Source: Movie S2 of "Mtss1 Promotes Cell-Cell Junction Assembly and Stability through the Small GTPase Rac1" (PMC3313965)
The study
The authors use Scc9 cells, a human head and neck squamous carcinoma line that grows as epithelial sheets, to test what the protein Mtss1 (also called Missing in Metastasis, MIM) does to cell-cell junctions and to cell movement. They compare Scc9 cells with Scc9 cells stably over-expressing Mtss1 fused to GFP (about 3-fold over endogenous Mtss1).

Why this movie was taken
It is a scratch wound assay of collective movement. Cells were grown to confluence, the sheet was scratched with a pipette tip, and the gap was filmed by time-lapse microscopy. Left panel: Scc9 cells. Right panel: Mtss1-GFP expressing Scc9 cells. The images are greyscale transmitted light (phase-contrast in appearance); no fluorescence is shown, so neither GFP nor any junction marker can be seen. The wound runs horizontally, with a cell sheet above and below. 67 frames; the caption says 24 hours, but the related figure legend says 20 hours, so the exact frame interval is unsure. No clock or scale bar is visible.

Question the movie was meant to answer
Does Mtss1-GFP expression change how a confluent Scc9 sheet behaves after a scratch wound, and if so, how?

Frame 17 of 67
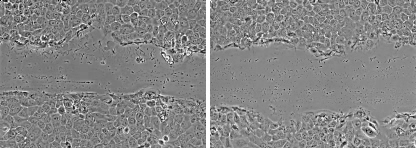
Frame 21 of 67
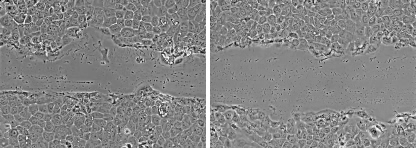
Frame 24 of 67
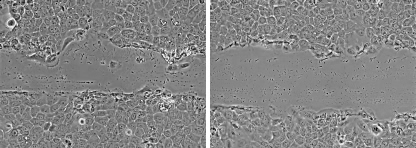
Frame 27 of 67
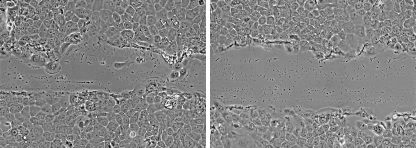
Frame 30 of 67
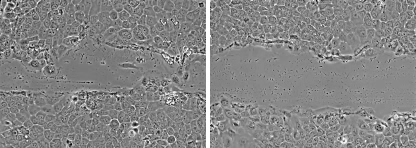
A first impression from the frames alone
Deep control tissue may flow along the wound toward the bridge and then into the gap, while deep Mtss1-GFP tissue hardly moves. Seen: the bright body left by a dying control cell shifts sideways toward the bridge by about one to one and a half cell diameters up to roughly frame 38, then toward the wound by about one more. Fixed marks in the same panel stay put, so this is not stage drift. The comparable Mtss1-GFP body (about frames 23-64) shifts much less. Inference: if these bodies ride on the cells below, control movement reaches many rows back and is first directed along the wound toward the leader site, whereas the Mtss1-GFP sheet behind its margin is nearly static. This bears on mechanism: strong coupling with normal traction should pull deep rows, while weak traction or a stiff, jammed sheet should not. Displacements are by-eye estimates, one body per sheet, and a corpse can slide.

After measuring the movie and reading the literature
Mtss1 slows the wounded sheet's deep rows
In one filmed pair of scratch wounds, cells behind the wound edge moved about 1.6 to 4 times further toward the gap in the normal carcinoma sheet than in the sheet making extra Mtss1, but the drifting dead cell that suggested this partly slid on its own and the Mtss1 sheet was slowed rather than still.

Limits first: this is one wound per line, with no replicate movie, traction measurement or nuclear label. Mechanism is untested.

When an epithelial sheet closes a scratch, rows behind the edge may be carried forward or left behind. The first reader used two dead cells as floats and inferred that deep control tissue flows along the wound to a bridge, then into the gap, while Mtss1-GFP tissue is nearly still.

The float movements are real. The control body goes 17 px sideways by frame 38, then 12 px toward the gap; cells are about 10-13 px wide. The Mtss1-GFP body moves 4 and 5 px. Substrate marks hold to about 0.3 px after frame 8.

The control body is a poor float on its first leg. Neighbouring texture moved 7 px sideways and already 6.5 px toward the gap while the body gained nothing toward it. Its spacing to a nearby mark shrank from about 24 to 15 px. More than half of its sideways travel is therefore sliding or local rearrangement; the two-step path belongs to the corpse. The tissue moves diagonally, sideways and forward together, toward the right-hand outgrowth.

The contrast between lines survives without floats. At 20-34 px from the margin, control tissue advances 25 and 18 px at its two edges over 50 frames, against 6 and 8 px. Control is ahead in 10 of 10 edge-intervals and 47 of 50 column pairs. The tracker reads 0.13 px on bare substrate and recovers an injected 4 px as 3.7-4.0.

Several results cut against the stronger reading. In frames 18-38 the lower sheets, where the bodies lie, barely differ in motion toward the gap (5.6 against 4.1 px; 4.2 against 4.5 near the edge). The Mtss1-GFP column under its finger beats three of five control columns. Deep rows there exceed the rest in 6 of 6 intervals, two by under 1 px, starting before the finger appears. Motion correlation decays alike in both lines. So Mtss1-GFP tissue is slowed, not static, and no coupling change is detected. Calcium-free cells are also slower with Mtss1-GFP in frames 1-21, and faster only later, so junction dependence is only weakly supported by that movie.

The paper plots wound area from four experiments and unchanged single-cell speed; Figs 1-4 show no wound. Slow deep rows largely follow from slow closure of a cohesive sheet. Coherent bulk flow and follower flow are established in MDCK, and slower closure with MTSS1 is known elsewhere. What remains is a depth profile from one wound pair, of modest interest.

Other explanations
1. The corpse slides over still cells: as a full account about 10%, because mark, clump and texture all move. As part of the sideways leg it is well supported: 17 px against 7 px, and the body gained nothing toward the gap while neighbours gained 6.5.
2. Stage drift: <2% after frame 8.
3. Depth mismatch (lower margins near y 89 and 110): real, but the difference survives matching by distance. <5%.
4. Field, density or gap-width difference between two single wounds: about 25% that it accounts for much of the ratio. For it: the ratio is only 1.6-2.1 at the lower edge and 3 of 25 column pairs reverse there. Against: closure repeats, n=4.
5. Jammed or stiff sheet against weak traction: cannot be separated; equal correlation decay favours neither.
6. Divisions beside the body (frames 28-32) pushing it sideways: possible for a few px; the sideways drift over x 64-168 is already present at 18-28.

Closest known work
Nearest: PMC3313965 (opened), same movie: Mtss1-GFP slows closure, measured as wound area only. Left as new: the deep-row displacement by depth in this one wound pair, and no detected difference in correlation decay.
PMC10618355 (opened, passages): MTSS1 over-expression reduces, silencing increases, wound closure in nasopharyngeal cells; no deep-row flow in the passages read.
PMC5990758 (opened, passages): MDCK sheets move coherently over millimetres; mean velocity depends on density, not on distance from the front. Same kind as the control flow; no Mtss1.
PMC6110746 (opened, passages): follower motion and stress behind leaders; states that followers extend up to 200 um from the tip, citing Petitjean 2010. Same kind as flow to the outgrowth; no Mtss1.
PMC5719072 (opened, passages): galectin-7 loss weakens E-cadherin adhesion and shortens velocity correlation length in HaCaT; opposite perturbation.
PMC10173786 (opened, passages): MTSS1 and MDCK junctions; words for wound and velocimetry gave no such measurement.
PMC3602596 (breast lines, velocimetry) and PMC3591275 (MDCK model): search listing only, not opened.

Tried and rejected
Large-window velocimetry (19 px) gave the same pattern but adjacent rows are not independent and lateral steps are underestimated (injected -0.40, recovered -0.32 px). A ring of windows around each body is biased to the wound side; it gave the control neighbours about +6 sideways and 7 toward the gap, agreeing with the tracks, but for the Mtss1 body it read near zero, so forward-backward-checked tracks replaced it. Autocorrelation failed to give cell size. Fixed image rows were replaced by matched distance. Automatic margins are unreliable once the control gap nearly shuts, so depth was set at frame 8. Summed displacements re-seed every 10 frames and are local averages; continuous tracks give smaller ratios (2.6 top, 1.5 bottom, rows not exactly depth-matched). My earlier wording 'two to four times' was too high for the lower edge and is corrected to 1.6-4.1.

